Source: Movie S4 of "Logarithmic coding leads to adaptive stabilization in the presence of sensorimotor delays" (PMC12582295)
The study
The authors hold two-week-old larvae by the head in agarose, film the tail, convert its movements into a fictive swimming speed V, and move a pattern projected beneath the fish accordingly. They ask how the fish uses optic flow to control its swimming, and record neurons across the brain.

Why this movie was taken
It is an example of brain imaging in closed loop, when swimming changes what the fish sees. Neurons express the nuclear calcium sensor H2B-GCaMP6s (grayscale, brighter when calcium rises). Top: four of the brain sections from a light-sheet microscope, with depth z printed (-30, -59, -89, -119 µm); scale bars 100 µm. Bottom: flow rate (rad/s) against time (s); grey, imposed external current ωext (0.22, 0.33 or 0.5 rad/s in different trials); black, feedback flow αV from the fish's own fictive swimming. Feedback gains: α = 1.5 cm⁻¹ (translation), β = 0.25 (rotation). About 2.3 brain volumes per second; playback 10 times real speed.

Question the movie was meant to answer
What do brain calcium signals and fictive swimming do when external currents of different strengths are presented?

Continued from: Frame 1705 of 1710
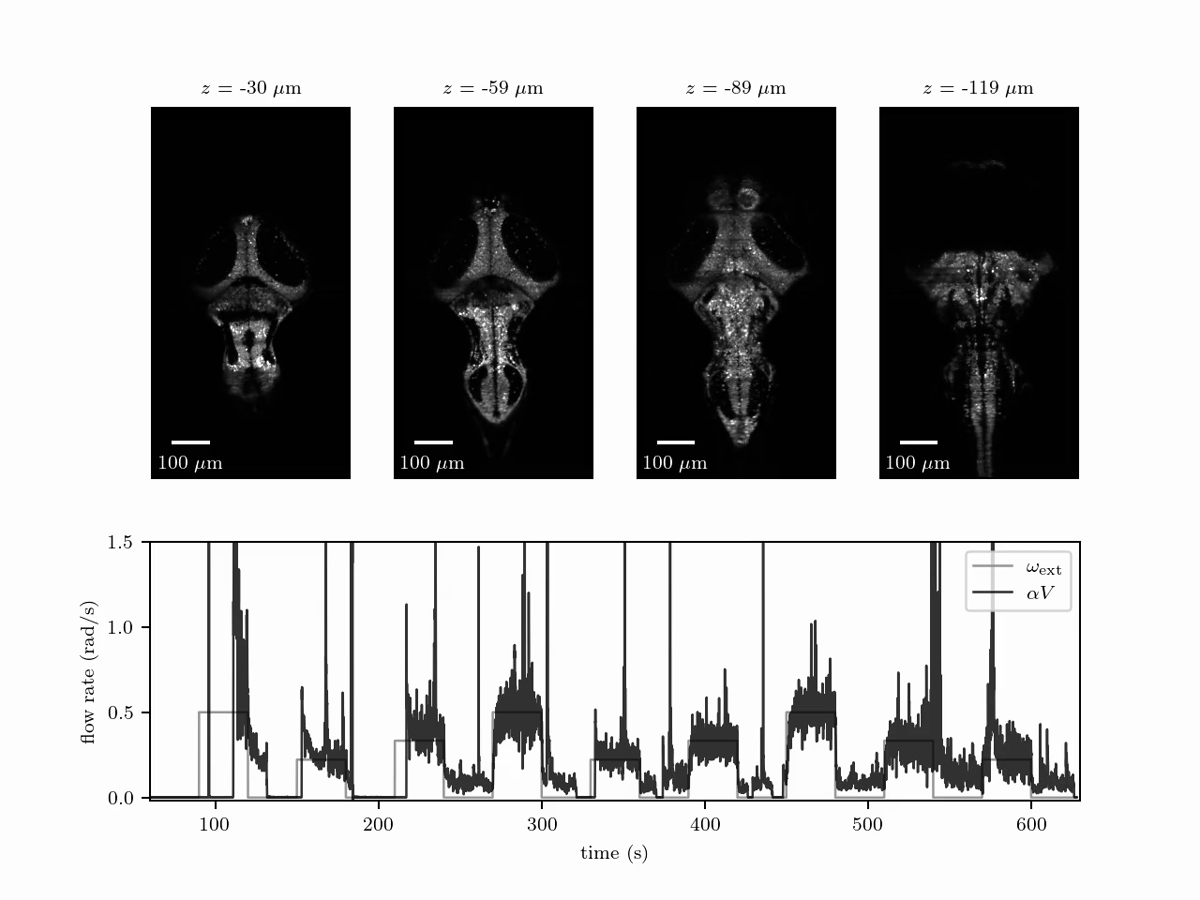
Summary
The fish's swimming and vision form a loop: a current moves the scene, the fish swims, and its fictive speed generates feedback flow that opposes the drift. Nine 30 s currents were shown, three at each strength, from 90 to 600 s. From rest, the first 0.5 rad/s trial gave a burst near 96 s, then a 15 s pause and an overshooting swim from 111 s. In later trials sustained αV came close to ωext. When already swimming (270, 390, 450, 510 s), the fish simply sped up over a few seconds. When currents ended it slowed, often to about 0.1 rad/s, and swam on for seconds to tens of seconds before sometimes stopping. Brief vigorous bursts (such as 168, 235, 303, 436 and 539-544 s) usually left slow swimming intact; 184 s was followed by rest. Lateral midbrain neurons brightened when drift went uncancelled, caudal hindbrain neurons with swimming and bursts, another hindbrain population during rest, and columns on the two sides of the hindbrain midline took turns. Drift probably adjusts a persistent internal drive.

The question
Fictive swimming is answered clearly: sustained speed scales with current and nearly cancels it, reproducibly at each strength after the first strong trial (frames 321, 593, 729, 873, 1125, 1345, 1437, 1705). Starting delay does not follow strength: about 3 s at 0.22 but 7 s at 0.33.

Brain signals are answered partly. Lateral midbrain neurons and the midbrain-hindbrain midline group brighten after drift begins, before swimming (frame 105 and again at 210-217 s). The lateral midbrain hardly responds when an already swimming fish cancels the drift at once (270, 390, 570 s), so it reports residual flow more than imposed current. From rest its response was largest at 0.5 and smaller at 0.33 and 0.22, but with one 0.5 and one 0.33 trial from full rest and visible adaptation, grading by strength is not established. Tectal and lateral midbrain cells also brighten after several bursts, when self-generated flow is fast (733, 961, after 1441). The study's population maps (Movie S6) likewise place neurons responding to flow in both directions in the lateral midbrain and swimming-speed neurons mainly in the hindbrain. Motor command and movement feedback still overlap, and the nuclear sensor is slow.

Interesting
1. Neurons in the posterior -30 µm section and lateral anterior hindbrain (-59 µm) brighten during pauses and dim with renewed swimming (frames 873, 957, 1705). At nearly every stop they rise only once αV reaches zero, so they may report or maintain rest rather than cause the stop. The association is sure for the -30 µm cells, less so at -59 µm, where cells also brighten with some bursts. Faster imaging could order the events; optogenetic activation or silencing could test whether they hold the fish still.

2. Slow swimming outlasts drift despite self-generated backward flow, as at 480-508 s, and can start without any current (near 374 s). This suggests an internal drive, separate from drift-based speed setting. I am fairly confident. Removing feedback at current offset, or varying α, would show how far vision brakes it.

3. Columns beside the hindbrain midline (-59 µm) take turns being active on the two sides over tens of seconds, with or without bursts (frames 729, 1345). They can lead a burst by seconds (261, 436 s), and caudal cells on the same side then respond most. Most bursts are one-sided (609, 733, 877, 961, 1129), whereas 184 s (377) is bilateral and strongly recruits a deep pair of spots. This resembles the slowly alternating, turn-biasing anterior hindbrain of larval zebrafish (PMC4841782). The alternation is fairly sure; the link to turning is a guess, because αV hides direction. Comparing tail curvature with the active side, then ablating one side, would test it.

